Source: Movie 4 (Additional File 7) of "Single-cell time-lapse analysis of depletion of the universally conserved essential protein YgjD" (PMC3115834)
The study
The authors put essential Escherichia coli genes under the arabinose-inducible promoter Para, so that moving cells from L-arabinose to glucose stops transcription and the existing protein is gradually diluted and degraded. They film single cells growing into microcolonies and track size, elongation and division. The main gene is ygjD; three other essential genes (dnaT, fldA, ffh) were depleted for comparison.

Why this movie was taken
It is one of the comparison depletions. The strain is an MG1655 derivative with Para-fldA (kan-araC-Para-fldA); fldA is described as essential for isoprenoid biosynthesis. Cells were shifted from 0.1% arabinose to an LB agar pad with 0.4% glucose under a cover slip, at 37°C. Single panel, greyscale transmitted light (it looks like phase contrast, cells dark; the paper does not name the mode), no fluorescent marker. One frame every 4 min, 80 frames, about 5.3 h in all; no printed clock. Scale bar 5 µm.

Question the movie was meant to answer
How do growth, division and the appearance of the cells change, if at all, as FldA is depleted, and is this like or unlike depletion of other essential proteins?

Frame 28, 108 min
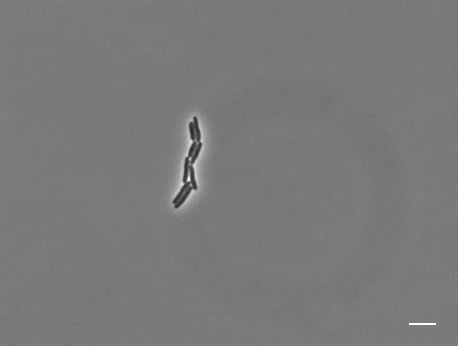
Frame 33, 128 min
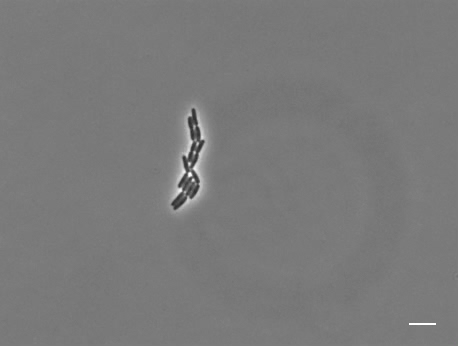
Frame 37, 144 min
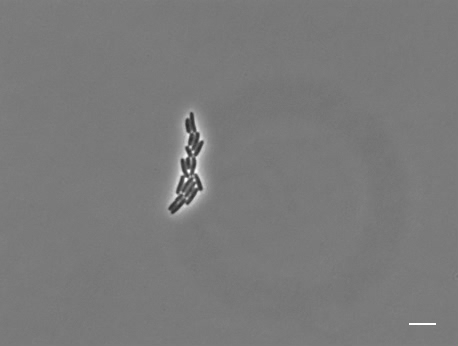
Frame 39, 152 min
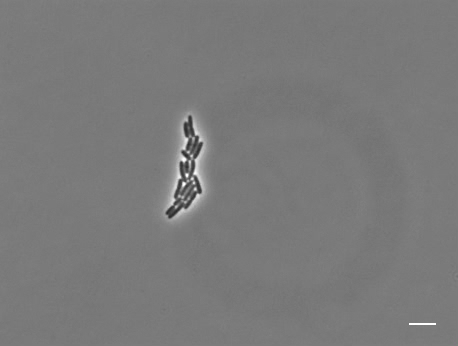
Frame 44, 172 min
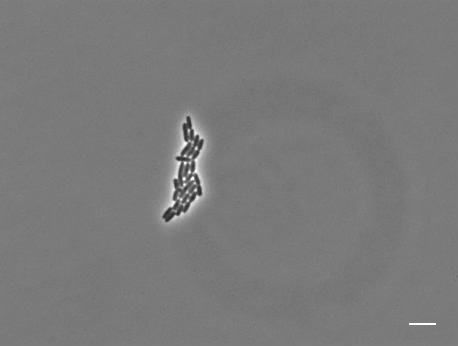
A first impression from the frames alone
Division keeps nearly its usual timing while elongation slows, giving very short cells before any cell lyses. Frames: division rounds fall near 12, 48-60, 84-88, 116-128 and 148-172 min, so the interval stays near 35-40 min. Elongation meanwhile slows from about a 35 min doubling to about 90 min by 144 min, and many fifth-round daughters are only 2-2.5 µm long. No cell filaments. Established: slower-growing E. coli are generally smaller, and both septal and lateral wall synthesis draw on the same undecaprenyl-linked precursor. Inference: FldA loss may first act as a growth-rate signal (quinones, ppGpp) before it acts as a wall defect, or the divisome may get scarce lipid II ahead of the elongasome. The background mentions neither a reductive-division phase for fldA nor a preference for septal synthesis.

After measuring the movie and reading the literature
FldA-starved bacteria shrink by division before bursting
In one colony of E. coli running out of the protein FldA, growth slowed but about 10 of 16 cells still divided on roughly the old schedule, leaving short cells before any burst; the paper's own supplementary plot already shows this shrinkage, and its cause was not tested.

What is missing comes first: no movie here tests why FldA-depleted cells shrink. There is no Para-fldA control on arabinose, no relA spoT version, and no reading of replication or wall synthesis. The evidence is one colony.

What is seen is real. Growth of the colony slows from about 104-112 min; by area the doubling time goes from 33-39 min to 100 min at 120 and 175 min at 144. Hand-measured lengths agree that growth slows, about 43 then 113 min, but give about 76 min over 136-168 where area gives about 200 (arithmetic on), so the late rate is uncertain. Divisions arrive at about 12, 44-52, 80-84, 116-128 and 148-172 min. In that last round about 10 of 16 cells divided by 168 min and about 6 did not. Area per cell is flat near 1.5 µm² to the eight-cell stage, then falls to 1.28 and about 0.88; newborn length goes from about 2.7 to 1.6 µm. The first cell fades at 176-180 min, after the shrinkage.

Controls mostly behave. Wild type on glucose doubles in 25-30 min at areas above this colony's maximum, though it dips to 40-41 min earlier, and Para-ygjD on arabinose dips to 62 min and recovers. The YgjD depletion repeats the pattern, slowing to over 110 min by 132 min while cells shorten. Ffh depletion does not: it slows, partly recovers, and its division size rises.

The simplest account is completion of divisions already programmed when growth fell. A (p)ppGpp part is plausible by analogy, since the YgjD size fall largely disappears without relA and spoT. Preferred supply of lipid II to the septum is not needed, as YgjD loss gives the same pattern. All three are inference for FldA.

The source paper already plots the finding. Figure S3A shows size at division falling from about 6 to 4.8 to below 4.2 µm, with generations spaced 30-40 min until the fourth. Two outlying cells did not shrink, and only 3 fifth-generation divisions appear, about 55 min later, so the schedule does not last. The text mentions lysis and a phenotype unlike YgjD's, and calls the YgjD change specific. Nearest outside results are Rcs activation, which slows and shortens cells, and IspG inhibition, which lyses them. What remains new is small: the likeness of the early fldA phase to YgjD, seen once and unexplained. Tracking fldA depletion with and without relA and spoT would decide it.

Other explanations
(1) (p)ppGpp actively lowers division size, about 45%; overlaps with the best explanation. For: YgjD precedent in the same lab. Against: never tested for fldA.
(2) The divisome gets scarce lipid II ahead of lateral wall, about 10%. For: later lysis, and FldA feeds isoprenoid synthesis. Against: YgjD gives the same pattern without a known lipid II defect; no direct evidence here.
(3) Envelope stress (Rcs), about 10%. For: PMC12607864, Rcs activation slows growth and cuts length added per cycle. Against: no reporter here.
(4) Crowding, pad exhaustion or segmentation loss makes the whole effect, about 5%. For: area dips of 40-62 min do occur in healthy controls, and hand lengths give less late slowing than area. Against: those dips recover, wild type doubles in 25-30 min at about 1,100-2,500 px, above this colony's maximum of about 1,060 px, and hand lengths show the shrinkage without any threshold.
(5) Division fully independent of growth: unlikely, since about 6 of 16 cells lag and S3A has only 3 later divisions, at 196-208 min, a gap of about 55 min.

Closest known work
Nearest, opened: PMC3115834 (source). Same: size fall at nearly even generation spacing for fldA in S3A, and the full slow-growth, constant-interval argument for YgjD. Left as new: only the colony growth curve for fldA, the order shrinkage-then-lysis, and the unremarked likeness to YgjD.
PMC12607864 (passages read): Rcs activation slows growth and reduces length added per cycle; different trigger.
PMC8835842 (passages read): IspG inhibition lyses E. coli and HMBPP rescues; the passages show fixed SEM, no size-before-lysis series.
PMC12262249 (passages read): 65 of 185 knockdowns with a growth defect get smaller as they slow, ribosomal ones do the opposite; the search words fldA and isoprenoid gave no passage.
PMC8510551 (passages read): CRISPRi morphology; fldA gave no passage.
PMC12407437 (abstract opening only): E. coli dividing faster than they grow become coccoid.

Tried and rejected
Automatic watershed merged side-by-side cells (2 objects for 4 cells in frame 15); its lengths were discarded for area per cell and hand-placed ends. Brightness or focus: background median steady at 121-122. Crowding or pad exhaustion: tested against wild type on glucose, not supported, though passing dips to 40-62 min in the two controls show the measure is noisy. My earlier reading that slowing is clearly steeper than the reader's 90 min is withdrawn, because hand lengths give about 76 min over 136-168. No per-cell elongation rates, sister correlations or complete lineage were obtained; wild-type area per cell was not used. Searches found no time-lapse of FldA or MEP-pathway depletion reporting size before lysis; open-access titles and abstracts only.

